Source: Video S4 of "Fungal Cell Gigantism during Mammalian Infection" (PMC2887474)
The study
The authors isolate unusually large C. neoformans yeast cells from the lungs of infected mice and examine their structure, replication, DNA content and interaction with host cells. They define giant cells as those more than 30 µm across, including the polysaccharide capsule that surrounds the cell body; typical yeast cells are 4–8 µm.

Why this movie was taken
It is one of four movies of giant cells replicating in vitro. Cells recovered from mouse lungs (about four weeks after infection, according to the related figure) were placed on Sabouraud agar for about 18 h at 30°C, then viewed live on the agar surface. The strain is probably the wild-type H99, but this is not stated for the movie. It is a single light-microscopy view with no fluorescent marker; the bluish-green tint reports nothing. The large round cells are giant cells; the small round cells around them are yeast of the same colony. The live microscope preview on a computer screen was recorded continuously with a camcorder, so resolution is low. No clock or scale bar; frame interval not stated.

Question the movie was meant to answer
How do giant cells replicate on agar, and what happens in and around them meanwhile?

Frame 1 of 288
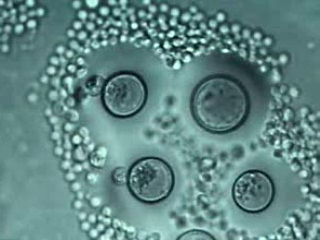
Giant *Cryptococcus neoformans* cells are budding among the small yeast of their colony. Each giant cell has a rigid wall around a single enlarged cell body and, outside it, a capsule of highly hydrated polysaccharide, mostly glucuronoxylomannan. The capsule is nearly transparent here, but its extent can be inferred because the small yeast pack against the edges of wide, cell-free zones around the giant bodies. Those bodies are about five or six times the width of their neighbours. Other work shows that giant cells carry many genome copies, generally in one nucleus, yet produce daughters of ordinary size. Budding normally proceeds by local wall growth at one site, delivery of cytoplasm and a nucleus through the neck, septation and release. The movie tests whether cells grown so large in the lung still do this on agar.

Two giant cells already carry a small body against the wall, probably a bud; the larger one contains dark granules, and another dark body lies beyond it, perhaps an earlier daughter. Two other fully visible giant cells show no obvious bud. Granules and vesicles, probably vacuoles or lipid stores, cluster unevenly in the cytoplasm. The small yeast are probably descendants of the giant cells, but one frame cannot establish lineage.

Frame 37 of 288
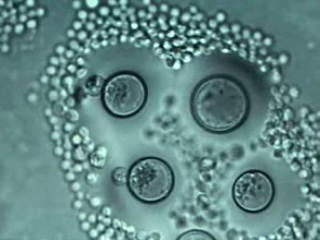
The giant cells made no visible progress in budding over this interval. Both attached bodies keep their size and position against the mother wall, no new bud emerges on the other two giant cells, and no daughter separates. In typical *C. neoformans* on rich medium, a bud takes on the order of an hour or more to grow, so this stretch probably covers only a small part of one budding cycle. With no clock, a pause in growth cannot be excluded.

The granules keep their uneven, clustered arrangement in each giant cell, and any small shifts are too close to the video noise to count as cytoplasmic movement. The small yeast also hold their places around the clear zones. That fits a stiff, hydrated capsule gel keeping them away from the giant cell walls, although cells packed on agar would move little anyway. The attachment of the two buds is steady, which supports their being buds but does not prove it.

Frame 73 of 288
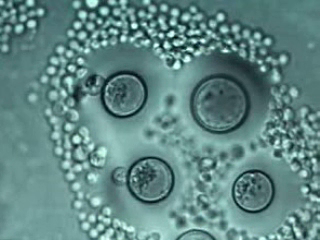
The larger bud makes its first, barely measurable move: late in this interval it begins to creep along its mother's wall, by less than a tenth of a small yeast's width. The mother, the other bud and the surrounding yeast keep their places, so this is neither stage drift nor movement of the colony. A neck that is just beginning to yield could allow it, or slow wall growth on one side could turn the bud. The dark body beyond the bud also begins to lighten very slightly, perhaps because it touches the bud and is disturbed by it.

Neither attached body visibly grows or separates, and the other two giant cells still show no bud. The dark granules in the bud look slightly altered, but they shift with the bud itself. The mother's granules change no more than those of the other giant cells, so they give no evidence of moving cytoplasm or of delivery through an open neck.

The small yeast keep the same border around the clear zones, so the capsules show no visible swelling or collapse.

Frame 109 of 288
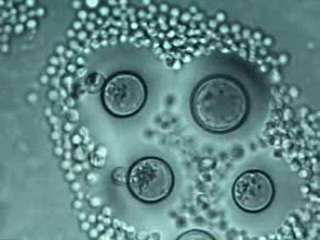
The larger bud goes on shifting along its mother's wall, about twice as fast as before. It covers roughly a seventh of a small yeast's width, away from the dark body beyond it, without clearly growing or leaving its mother. The mother's own outline stays put, so this is not simply stage drift. A newly septated daughter can pivot like this once the neck no longer holds it rigidly; slow wall growth at the neck could also turn it. Pressure from the neighbouring yeast is less likely, because those nearest the bud hardly move. The frames cannot decide between the first two, and a gap in the wall is not resolved.

The dark body beyond the bud pales gradually over the same interval. Neighbouring yeast keep their focus, so this cell is probably tilting or changing height beside the moving bud, although its contents could be changing.

Granules on the mother's bud-facing side rearrange more than those of the other giant cells. That suggests living, moving cytoplasm, though no granule can be traced between mother and bud. The smaller bud stays fixed, and the other two giant cells remain without buds. The clear zones hold their borders, so the capsules show no change.

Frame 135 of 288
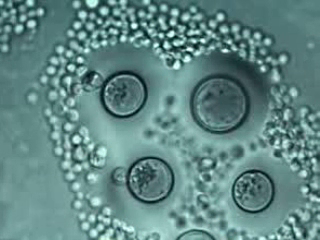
The giant cell with the larger bud is probably starting to let its daughter go. The daughter keeps creeping through most of the interval, its path turning from along the wall to outward, and then speeds up over the last few frames. By the end it overlaps the mother's dark wall less, while the mother stays put. Its internal dark and bright patches also change their arrangement, as if it were turning. These changes fit a septated neck that has become a loose hinge. A complete gap is not resolved, so release is not established.

The yeast just outside the daughter begin to give way slightly, while those further out stay still. That is what a bud pressing outward would do, rather than a colony pulling on it.

The dark body beyond the daughter goes on losing its darkness and ends as a pale, ring-edged cell. Neighbouring yeast keep their focus, so this cell probably tilted or changed height locally; a change in its contents is also possible. It now looks more like an ordinary small yeast, but its parentage remains unknown.

The smaller bud stays fixed, the two other giant cells remain unbudded, and the capsule zones hold their borders.

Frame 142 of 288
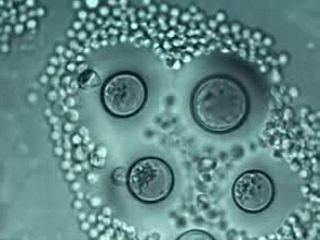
The giant cell with the larger bud now appears to have released its daughter. The daughter slides outward by about a third of a small yeast's width, fastest about midway through the interval and more slowly by its end. A narrow pale strip remains between it and the mother's wall, where they overlapped before, while the mother stays in place. This strengthens the septated-neck reading, although a thin, unresolved tether could remain.

In baker's yeast, chitinase and glucanases digest the septum to free the daughter; a comparable loosening probably ended here. The faster slide probably came when the last wall material gave way, perhaps with compressed capsule gel releasing stored strain. It builds up and dies away over several frames, so this is a yielding neck in a resisting medium rather than an instantaneous snap. The daughter's side facing the mother looks tapered, which could be a neck remnant or simply a turn of the cell.

The daughter presses into the yeast at the capsule edge. The nearest cells, including the pale one, shift or lose definition, while cells one or two rows further out barely move, so the daughter appears to push them. It still lies within the mother's capsule zone, so detachment has not yet meant escape. The smaller bud stays attached, and the other giant cells remain unbudded.

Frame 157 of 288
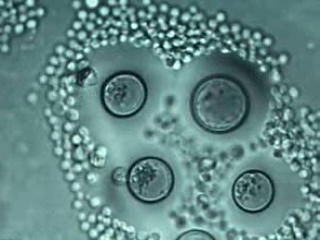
The giant cell's daughter is now moving out through its mother's capsule zone, which makes release much more likely. It slows to well under half the pace of its release but keeps creeping outward, and the strip beside the mother's wall widens to roughly half a small yeast's width. The mother stays put and nothing pulls the daughter back. A stretching, unresolved tether is still possible, but a rigid neck is not.

Yeast have no motility, so the daughter is probably being carried passively. Slow creep after the faster release would fit a viscoelastic capsule gel relaxing and squeezing the daughter away from the wall. A pull from the colony fits less well. The yeast directly ahead are displaced by up to a quarter of their width, while those a few rows further out hardly move, as expected if the daughter pushes them. In other work, cryptococcal buds are thought to leave through a local opening in the capsule [PMC7957021], but no such channel is visible here.

The daughter's bright patch shrinks and its mother-facing side changes shape, probably because it is turning. It wedges into the border, where adjacent yeast shift and blur. The other bud remains attached, and the mother shows no replacement bud.

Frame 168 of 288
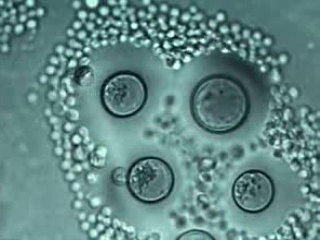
The giant cell's daughter keeps moving out through its mother's capsule zone and turns as it goes, so it now behaves as a free cell. It has begun to speed up again. The space between it and the mother's wall grows to about one small yeast's width. Over the same interval its tapered mother-facing side gives way to a rounder outline and its bright patch tilts. That makes rotation a better explanation for the taper than a neck remnant, and a tether less likely, though not excluded.

The daughter is about twice as wide as most neighbouring yeast, so it is larger than the ordinary-sized daughters described in the first note, yet far smaller than its mother. As it wedges into the border, the nearest yeast are pushed outward by about a fifth of their width while cells several rows out stay still. Movement that fades with distance points to a push from the mother's side rather than drag from the colony. Passive squeezing by capsule gel still fits, but a gel that only relaxed should drive the daughter ever more slowly, so the pick-up suggests that the packed yeast ahead are also giving way.

The mother shows no replacement bud, and the other giant cells are unchanged.

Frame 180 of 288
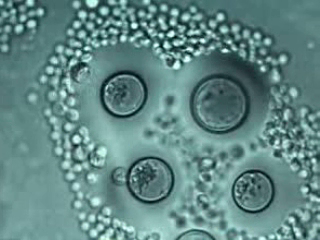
The giant cell's daughter is now crossing from its mother's capsule into the surrounding colony. It moves outward without a jump but faster than in the two previous intervals, and the space behind it grows to nearly two small-yeast widths with no pull-back, so a tether is now very unlikely. The internal bright patch breaks up into a smaller curved feature facing the mother while a dark crescent remains on the outer side, which fits further turning, though some tilt or change in height could contribute.

Border yeast bend into an arc around the daughter's outer side, and one beside it lies obliquely, as if pushed aside. They come very close to its wall, so the daughter probably has only a thin capsule of its own, unless the cells overlap in height. No yeast enters the space it leaves, which suggests the mother's gel still excludes them. The border yeast move only where the daughter meets them and less with each row outward, so squeezing by the mother's capsule is more plausible than colony drag. The higher pace suggests that the border yields once the first yeast are wedged apart.

The mother shows no replacement bud, and the other bud stays attached.

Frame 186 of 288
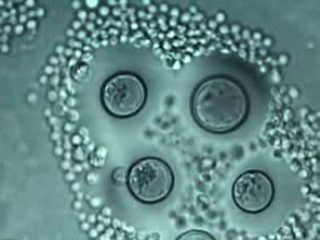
The giant cell's daughter is still moving outward but has begun to slow, probably because the packed yeast at the capsule's edge now resist it more. Over these few frames it gains about a seventh of a small yeast's width on its mother, at roughly three quarters of its earlier pace. The yeast on its outer side are pushed outward by up to a tenth of their width, while more distant cells stay put. Such slowing would be expected if the push from the capsule gel weakens toward the gel's edge while the colony resists. The colony is moving ahead of the daughter only where she presses on it, which again argues against a pull from outside.

The daughter's interior keeps changing. The dark outer crescent thins and breaks up, while the bright patch becomes a slanting band of spots across the middle. The change is gradual, so the cell is probably still rolling or tilting as it goes, though moving vacuoles or a small change in height could contribute.

The mother's wall stays smooth, with no visible new bud, and the other giant cell's bud remains attached.

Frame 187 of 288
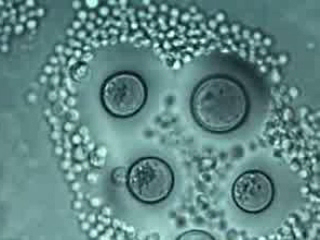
The giant cells and the released daughter did not visibly change over this single-frame step. The daughter stays among the yeast at the edge of its mother's capsule, at nearly the same distance from her wall. The yeast around it hold their places, and the other giant cell's bud remains attached. One frame is too short to show whether the slowing daughter has come to rest.

The daughter's slanting band of spots now looks more like a single patch, and granules in the giant cells look softer. Fine detail is lost across the whole field at once, so this is a video effect rather than moving vacuoles or cytoplasm. It also means that the finest interior changes in the last note are weak evidence for rolling, although the earlier, larger changes in the daughter's outline and bright patch still support turning.

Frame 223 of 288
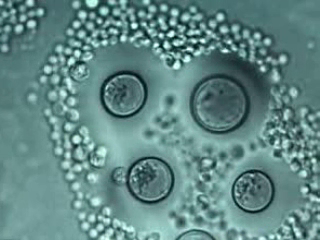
The giant cell's daughter comes virtually to rest at the edge of its mother's capsule. It creeps outward by about another tenth of a small yeast's width, nearly all of it early in the interval, and then its movement becomes hard to detect. The yeast on its outer side ease outward by a similar amount and settle with it, while yeast elsewhere around the clear zone keep their places. The daughter does not recoil toward its mother, so whatever pushed it is now roughly balanced by the resistance of the packed colony.

The daughter's appearance still changes gradually. Its dark outer crescent weakens, its outline looks more evenly round and its interior becomes granular throughout. A little more rolling or settling into focus would explain this better than growth, since its width holds at about twice that of most neighbours.

The mother's dark granules form a more distinct curved chain, perhaps from organelle movement, but recovered video detail could exaggerate this. She shows no replacement bud. The other giant cell's bud stays attached at the same size, and the capsule borders hold.

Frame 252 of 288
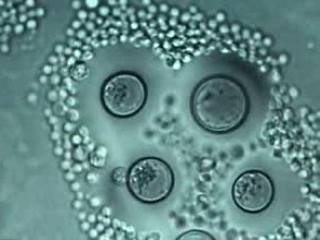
The released daughter stays lodged at the edge of its mother's capsule, neither clearly advancing nor recoiling, so the balance between the force that moved it and the resistance of the packed yeast now looks lasting. Its width also holds, and it shows no bud of its own.

What still changes is inside the cells. The daughter's bright and dark patches gradually regroup while its outline stays in place, and its mother's dark granules slowly shift from a drawn-out curved chain to a more compact cluster. The mother's granules change only a little more than those of the other giant cells, so organelle movement, probably of vacuoles or lipid bodies in live cytoplasm, is a tentative reading that video detail could partly explain. In the daughter, slight rolling could do the same. Two yeast touching the daughter change shading slightly, perhaps by tilting as the packing settles.

The mother shows no replacement bud. The other giant cell's bud remains attached at the same size, and the capsule borders hold.

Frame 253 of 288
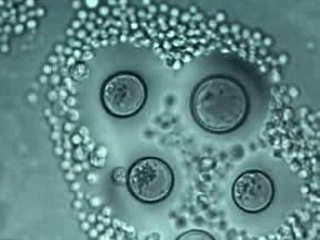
The giant cells and the released daughter did not visibly change over this single-frame step. The daughter remains lodged among the yeast at the edge of its mother's capsule, neither gaining nor losing distance from her wall. The other giant cell's bud stays attached, and the capsule borders hold. This agrees with the daughter having come to rest, but one frame adds little to that.

The mother's dark granules and the daughter's bright patch look softer. Because this happens at once in several cells, it is a loss of video detail rather than organelle movement. The mother's wall stays sharp while her granules blur, so a sharp wall does not by itself vouch for granule changes, and the compact cluster remains only tentative evidence of moving vacuoles or lipid bodies.

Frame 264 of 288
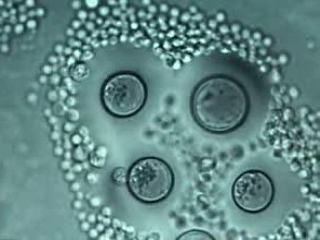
The giant cells and the released daughter show no clear change over this interval, so the system remains in the resting state it reached after release. The daughter stays lodged among the yeast at the edge of its mother's capsule, with no new advance or recoil and no visible growth or bud of its own. The space it crossed is still free of small yeast, as expected if the mother's capsule gel still fills it, although tightly packed yeast might not move in anyway.

The mother's dark granules and the daughter's mottled interior become crisper, but so do granules in the other giant cells. This is mostly recovered video detail, and slow organelle movement cannot be separated from it.

The mother starts no visible replacement bud and the other giant cell's bud stays attached at the same size, so any further budding is too slow to detect over this stretch.

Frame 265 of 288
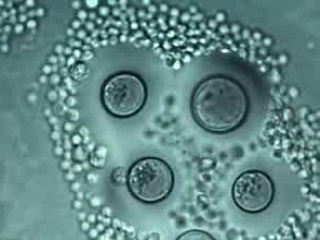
The giant cells and the released daughter did not visibly change over this single-frame step. The daughter stays lodged among the yeast at the edge of its mother's capsule, with the same space between it and her wall. No replacement bud appears on the mother, the other giant cell's bud stays attached, and the capsule borders hold. This fits the resting state described before, but one frame adds little support.

The mother's dark granules lose contrast and fine outline, and granules in the other giant cells and the texture of the small yeast soften at the same moment. Cytoplasm would not rearrange in separate cells at once, so this is lost video detail. Such softening recurs every few frames, so granule changes that appear or vanish with it are no evidence of organelle movement. The mother's broader rearrangement while her bud first crept along the wall outlasted such flicker and exceeded that in the other giant cells, so it still stands. So do the daughter's release and outward travel.

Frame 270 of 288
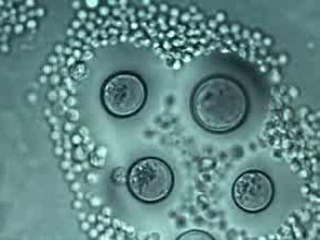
The giant cells and the released daughter did not visibly change over these few frames. The daughter stays lodged among the yeast at the edge of its mother's capsule, the mother shows no replacement bud, and the other giant cell's bud stays attached at the same size. The daughter's bright patch looks slightly crisper, but this is no larger than the video flicker and is not evidence of turning.

The capsules still seem to set where the small yeast can sit. Yeast fill the notch between the mother's clear zone and that of the largest giant cell without advancing further, as expected where two rounded gels meet. The small cells in the middle of the group of giant cells remain blurred and dark while the giant walls are sharp, so they probably lie at another height, in the space left between or under the capsules. Their stillness fits confinement by gel, but so short an interval cannot test it.

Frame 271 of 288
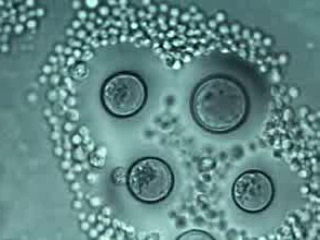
The giant cells and the released daughter did not visibly change over this single-frame step. The daughter stays lodged among the yeast at the edge of its mother's capsule, at the same distance from her wall. The other giant cell's bud remains attached, and no new bud appears on any giant cell. The yeast around the clear zones and the blurred cells between the giant cells also keep their places, so nothing suggests that the capsules swelled or collapsed.

Small differences in the mottling of the daughter and in the granules of several giant cells appear together and are no larger than the video flicker, so they do not show organelles moving. The step agrees with the resting state after release but is too short to test whether budding has paused or is continuing too slowly to detect.

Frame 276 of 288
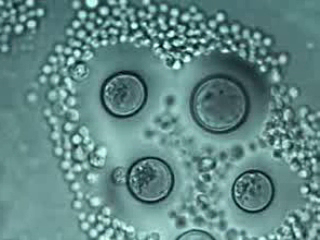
The giant cells and the released daughter did not visibly change over these few frames. The daughter stays lodged among the yeast at the edge of its mother's capsule, the mother starts no replacement bud, and the other giant cell's bud stays attached at the same size. The capsule borders hold as well. The mother's granules and the daughter's mottling sharpen slightly, but not beyond the video flicker, so they show no organelle movement.

The coarse layout of the cytoplasm does survive the changes in video detail. In the mother and in the giant cell that still carries a bud, granules crowd toward the side where the bud forms or formed, as polarised transport might produce. However, the smaller unbudded giant cell has a similar lopsided cluster. The crowding is therefore not specific to budding, and probably reflects how vacuoles and lipid stores settle in such large cells.

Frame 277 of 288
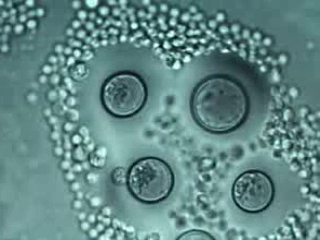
The giant cells and the released daughter did not visibly change over this single-frame step. The daughter stays lodged among the yeast at the edge of its mother's capsule, the other giant cell's bud remains attached, and no new bud appears. Fine granules soften in several separate cells at once, which is another loss of video detail rather than cytoplasm rearranging.

The largest giant cell keeps its two dark bodies in the same places through this softening, so they are real structures, probably lipid stores or dense vacuoles. The rest of its interior looks smoother and less granular than in the other giant cells. A large central vacuole could produce that, but so could focusing at a different depth in such a thick cell. Its capsule border also holds against the packed yeast, with no sign of swelling or collapse.

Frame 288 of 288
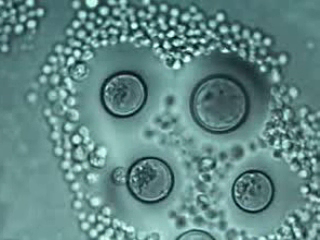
The giant cells and the released daughter end the movie in the same resting state. The daughter stays lodged among the yeast at the edge of its mother's capsule, the other giant cell's bud remains attached at the same size, and no new bud appears. The mother's granules shift in contrast only within the video flicker, so they show no organelle movement here.

Across the movie, one giant cell lets a finished daughter go, and that daughter passes out through the capsule zone to the colony's edge, pushing aside the yeast directly in its path. The other bud keeps its outline, but the pattern inside it has slowly changed since the start, so that attached bud is probably alive with moving contents, although a slight tilt or focus change could contribute. Bud emergence, growth and nuclear delivery were never seen, so the movie supports the last steps of budding rather than a full cycle. The mother's wall stays smooth and her outline unchanged after release, so separation left no visible damage. Whether she would bud again, and whether the small yeast descend from these giant cells, remains untested here.

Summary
Giant *C. neoformans* cells sit among small yeast, each in a clear zone probably filled by its hydrated polysaccharide capsule, which keeps the yeast off its wall. The movie has no clock, so times are frame numbers. At frame 1, two giant cells carry a bud. Neither bud visibly grows. From about frame 60 the larger bud creeps along its mother's wall, barely at first, and the dark cell beside it pales. From about frame 130 it slides outward, fastest near frame 137, and by frame 142 a pale strip separates it from the wall. This fits a septum giving way, although the neck is not resolved. The daughter slows until about frame 157, speeds up again to about frame 180 while turning, then slows and is almost at rest by about frame 195, where it stays through frame 288. The yeast directly ahead are pushed outward by nearly their own width, those further out by less, and yeast elsewhere stay put. Because yeast lack motility, a push from the mother's side, probably by capsule gel, fits better than a pull from the colony. The mother's outline stays unchanged without a replacement bud, the other bud stays attached, and the clear-zone border shifts only where the daughter presses.

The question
The movie answers this partly. Frames 1 to 142 show that a giant cell on agar can release a much smaller daughter, as in budding, while keeping its own size and wall. Frames 142 to about 195 show that daughter crossing the capsule zone and displacing neighbouring yeast, and later frames show it at rest. Around these events, the other giant cells stay unbudded or keep their bud, and small yeast remain outside the clear zones. Video S3 of the paper appears to show the same group later: the daughter is still at the border, its mother has no new bud, and the second bud leaves abruptly within about one frame. That supports both attached bodies being buds. Bud emergence, bud growth, nuclear delivery and septum formation are not seen here, and complete separation is inferred from sustained travel without recoil. The duration of a cycle and the parentage of the small yeast remain unknown.

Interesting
1. The daughter leaves in a quick slide, slows, speeds up again and stops at the capsule's edge. The mother's gel may store strain and expel daughters, with the second burst coming as packed yeast give way. The motion and the local push on the yeast are clear; the source of the force is a guess. In Video S2 a bud crosses a visible capsule toward a thin ring of yeast, where a large colony could not pull it. Compare acapsular or capsule-digested giant cells, with tracer beads in the gel and colony.

2. The daughter is about twice as wide as most neighbouring yeast, though far smaller than its mother, and the second bud is nearly as large. Buds in Videos S1 and S2 look closer to their neighbours' size, so this is not general. In other work, daughters of giant cells induced in vitro were often diploid or aneuploid [PMC5959070], so extra genome copies are possible; late release is another explanation. Stain DNA in freshly released daughters, and follow their size and offspring.

3. Small yeast nearly touch the daughter and do not enter the space behind it. The daughter may have little capsule, while its mother's gel closes behind it. Confidence is moderate, because cells may overlap in height and packed yeast may not move anyway. Image anti-capsule antibody in three dimensions during release, and test whether beads enter its path.

